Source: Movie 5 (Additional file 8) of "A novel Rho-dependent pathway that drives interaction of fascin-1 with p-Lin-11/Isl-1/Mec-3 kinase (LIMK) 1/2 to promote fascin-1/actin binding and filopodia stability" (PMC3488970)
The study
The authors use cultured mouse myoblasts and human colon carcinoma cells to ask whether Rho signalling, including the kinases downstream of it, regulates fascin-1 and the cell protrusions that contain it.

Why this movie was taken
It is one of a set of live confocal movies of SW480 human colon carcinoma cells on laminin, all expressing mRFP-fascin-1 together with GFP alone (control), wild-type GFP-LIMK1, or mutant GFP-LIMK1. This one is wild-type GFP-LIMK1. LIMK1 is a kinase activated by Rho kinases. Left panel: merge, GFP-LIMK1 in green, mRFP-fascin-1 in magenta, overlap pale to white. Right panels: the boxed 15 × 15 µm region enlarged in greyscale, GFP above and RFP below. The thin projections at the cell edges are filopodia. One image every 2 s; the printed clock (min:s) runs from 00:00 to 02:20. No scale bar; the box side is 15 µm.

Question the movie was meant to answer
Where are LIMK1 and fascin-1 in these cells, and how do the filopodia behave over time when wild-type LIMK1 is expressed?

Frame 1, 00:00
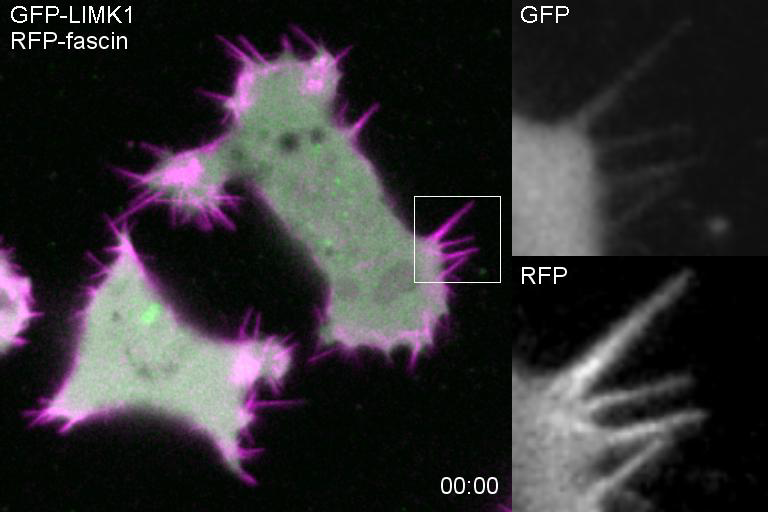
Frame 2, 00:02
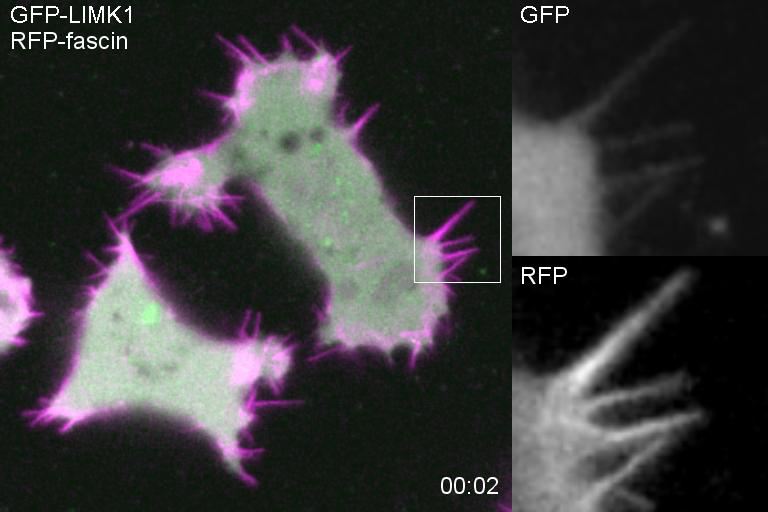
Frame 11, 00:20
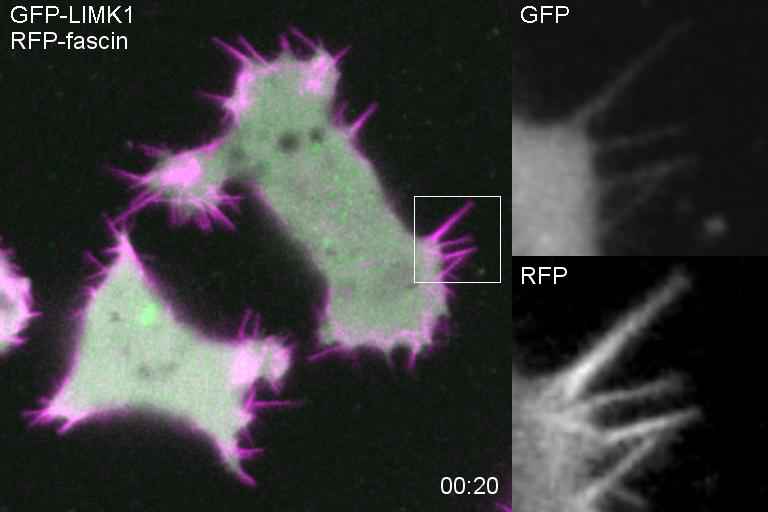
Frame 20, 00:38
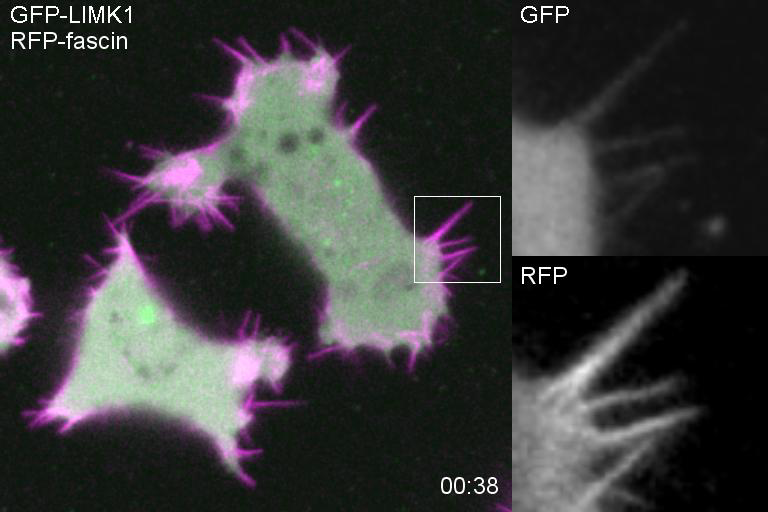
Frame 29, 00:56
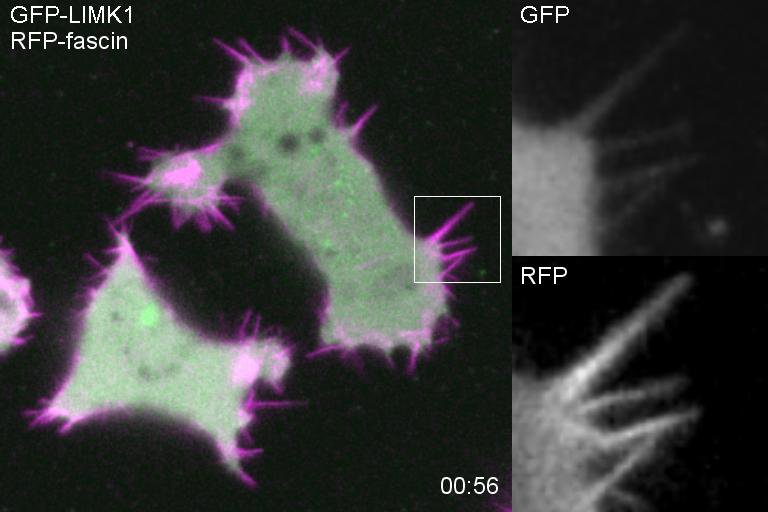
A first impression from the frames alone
One cell runs two filopodial regimes: steady serial growth at the left lobe and near-constant length at the boxed edge. Seen: one left-lobe filopodium advances about 6 µm over 140 s (near 0.045 µm/s). A second grows from a stub at about 00:56, and a third spike appears from about 01:22. The four boxed shafts persist with net tip change of about 0.4 µm or less for the longest and third. GFP-LIMK1 looks similarly diffuse throughout this cell. Known: LIMK1 is activated by Rho kinases, and tip formins or Ena/VASP drive filopodial assembly. Inference: LIMK1 expression alone does not set filopodial length dynamics. A local factor (LIMK1 activation state, tip polymerases, adhesion or filament age) must decide between growing and holding. Stabilised filopodia may be a local state rather than a cell-wide one.

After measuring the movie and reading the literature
One cell has both growing and still filopodia
In one cancer cell engineered to make extra LIMK1, a protein thought to steady finger-like projections, four of six projections followed on one lobe grew within about two minutes while the three measurable ones in the authors' enlarged box shortened slightly, but the two regions were not cleanly different.

The reader's growth figures hold up in one cell. On the left lobe four of six filopodia followed grew. One advanced about 6 µm in 138 s at 0.048 µm/s, a second left a stub near 54 s and gained over 3 µm before slowing, and a third set off near 80 s. A debris spot beside them keeps its brightness and drift is negligible, so focus is an unlikely cause. Part of the 6 µm may be the lobe edge moving out or shafts merging, because an older shaft fades above it and GFP rises along it.

None of the three measurable boxed filopodia grew. They shortened by 0.5 to 0.75 µm in the enlarged panel, although one shortened only 0.2 µm in the main panel.

The claim of two regimes is weaker than it looked. Two of the six lobe filopodia shortened. A spike just below the box grew about 3 µm and vanished. Four of six against none of three could be chance, and the shafts were chosen by hand. Edge similarity over two minutes spans 0.07 to 1.00 in 27 windows; the lobe's upper-left flank is lowest but its lower right is steady.

Mean GFP-LIMK1 is similar at lobe and box. So in this cell the amount of LIMK1 does not by itself set whether a filopodium grows. Its activity, and any tip or adhesion factor, were not imaged: the cause is untested. Fascin relative to LIMK1 tracked turnover in one of five cells only.

My similarity score cannot stand as support for LIMK1 stabilisation: the wild-type cell beats the GFP cell, but the kinase-dead cell scores as high as wild type. I tracked no single tips in the other movies, and there is no second wild-type movie, so the pattern has not been repeated.

The paper reports lower mean tip displacement, about 1.5 against 4.2 µm, and shows only still filopodia from this cell (Fig 8B, E, F). One cell with some larger movements does not contradict a mean. It does show that the choice of filopodia matters, since boxed ones ranged under 1 µm and lobe ones up to 6 µm.

Mixed behaviour within one cell is known; the nearest paper opened is Filopodyan, with VASP-responding and non-responding filopodia side by side, and local myosin IIA and adhesion effects are also published. Extension speed is ordinary. This is a new case of a known kind, useful as a sampling caution.

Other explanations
1. Regional bias (lobe flank grows, box holds), about 15%. For: 4 of 6 v 0 of 3; the two least similar windows of 27 are on the flank. Against: 2 of 6 lobe shafts shorten; Q2 beside the box; changing bottom corners; shafts hand-chosen, p = 0.12.
2. Local fascin excess relative to LIMK1 marks active edge (contributor, not exclusive), about 10%. For: 1 of 5 cells, rho -0.69, n = 27 neighbouring windows. Against: 4 of 5 cells show no significant relation (lower cell -0.21, T508A -0.18, GFP +0.14, D460A +0.10); saturation; could be consequence or thickness.
3. Focus or tilt, about 5%. Against: steady debris spot, progressive tips. For: lobe gradient variance falls; L6 emerges among neighbours.
4. Sideways sweep, merging or lobe-edge advance gives part of L2's 6 µm, about 25%. For: the older upper shaft fades as L2 grows; the GFP rise in L2. Against: smooth tip advance. It would not explain L3, whose GFP hardly rises (27 to 32).
5. Bleaching gives part of the box shortening, about 30%; corrected by a fixed 12% only.

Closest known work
Nearest: PMC5626553 (Filopodyan; passages opened): filopodia that respond and do not respond to VASP lie side by side in one growth cone. Same: molecular and behavioural variety within one cell. Differs: neurons, tip marker, no LIMK1.
PMC6689027 (passages opened): in Cos-7 cells, filopodia with myosin IIA at the base outlive others in the same cell; the effect is local. Differs: myosin X-induced.
PMC3012734 (passages opened): stable and unstable filopodia by position on one growth cone on patterned laminin.
PMC4167701 (passages opened): maturing and disassembling filopodial adhesions in the same cell region.
PMC5651867 (passages opened): extension 53 ± 19 nm/s, close to 48-65 nm/s here.
PMC2910478 (abstract opening only): some filopodia stationary, lateral ones move.
Left as new: only that such variety is visible in one SW480 cell overexpressing wild-type LIMK1.

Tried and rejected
Stage drift and the black-level change after frame 1 were rejected as causes. Focus is unlikely but not fully excluded. First sectors for L2, L6 and B1 were faulty (debris spot, other shafts, box line) and redrawn; L6 still merges and B4 failed.
Fascin:LIMK1 ratio as predictor: 1 of 5 cells. A coarser version was negative in both cells of this movie (-0.57, -0.62) and weakly in T508A (-0.31), but outside this cell it was lost once windows without filopodia were removed.
Edge similarity as proof of LIMK1 stabilisation: rejected. Wild type 0.89 exceeds GFP 0.26 and T508A 0.61, but kinase-dead D460A scores 0.93, against the paper's order; few filopodia, blur and noise affect this score. The GFP movie is already only 0.75 at 12 s against 0.99 here.

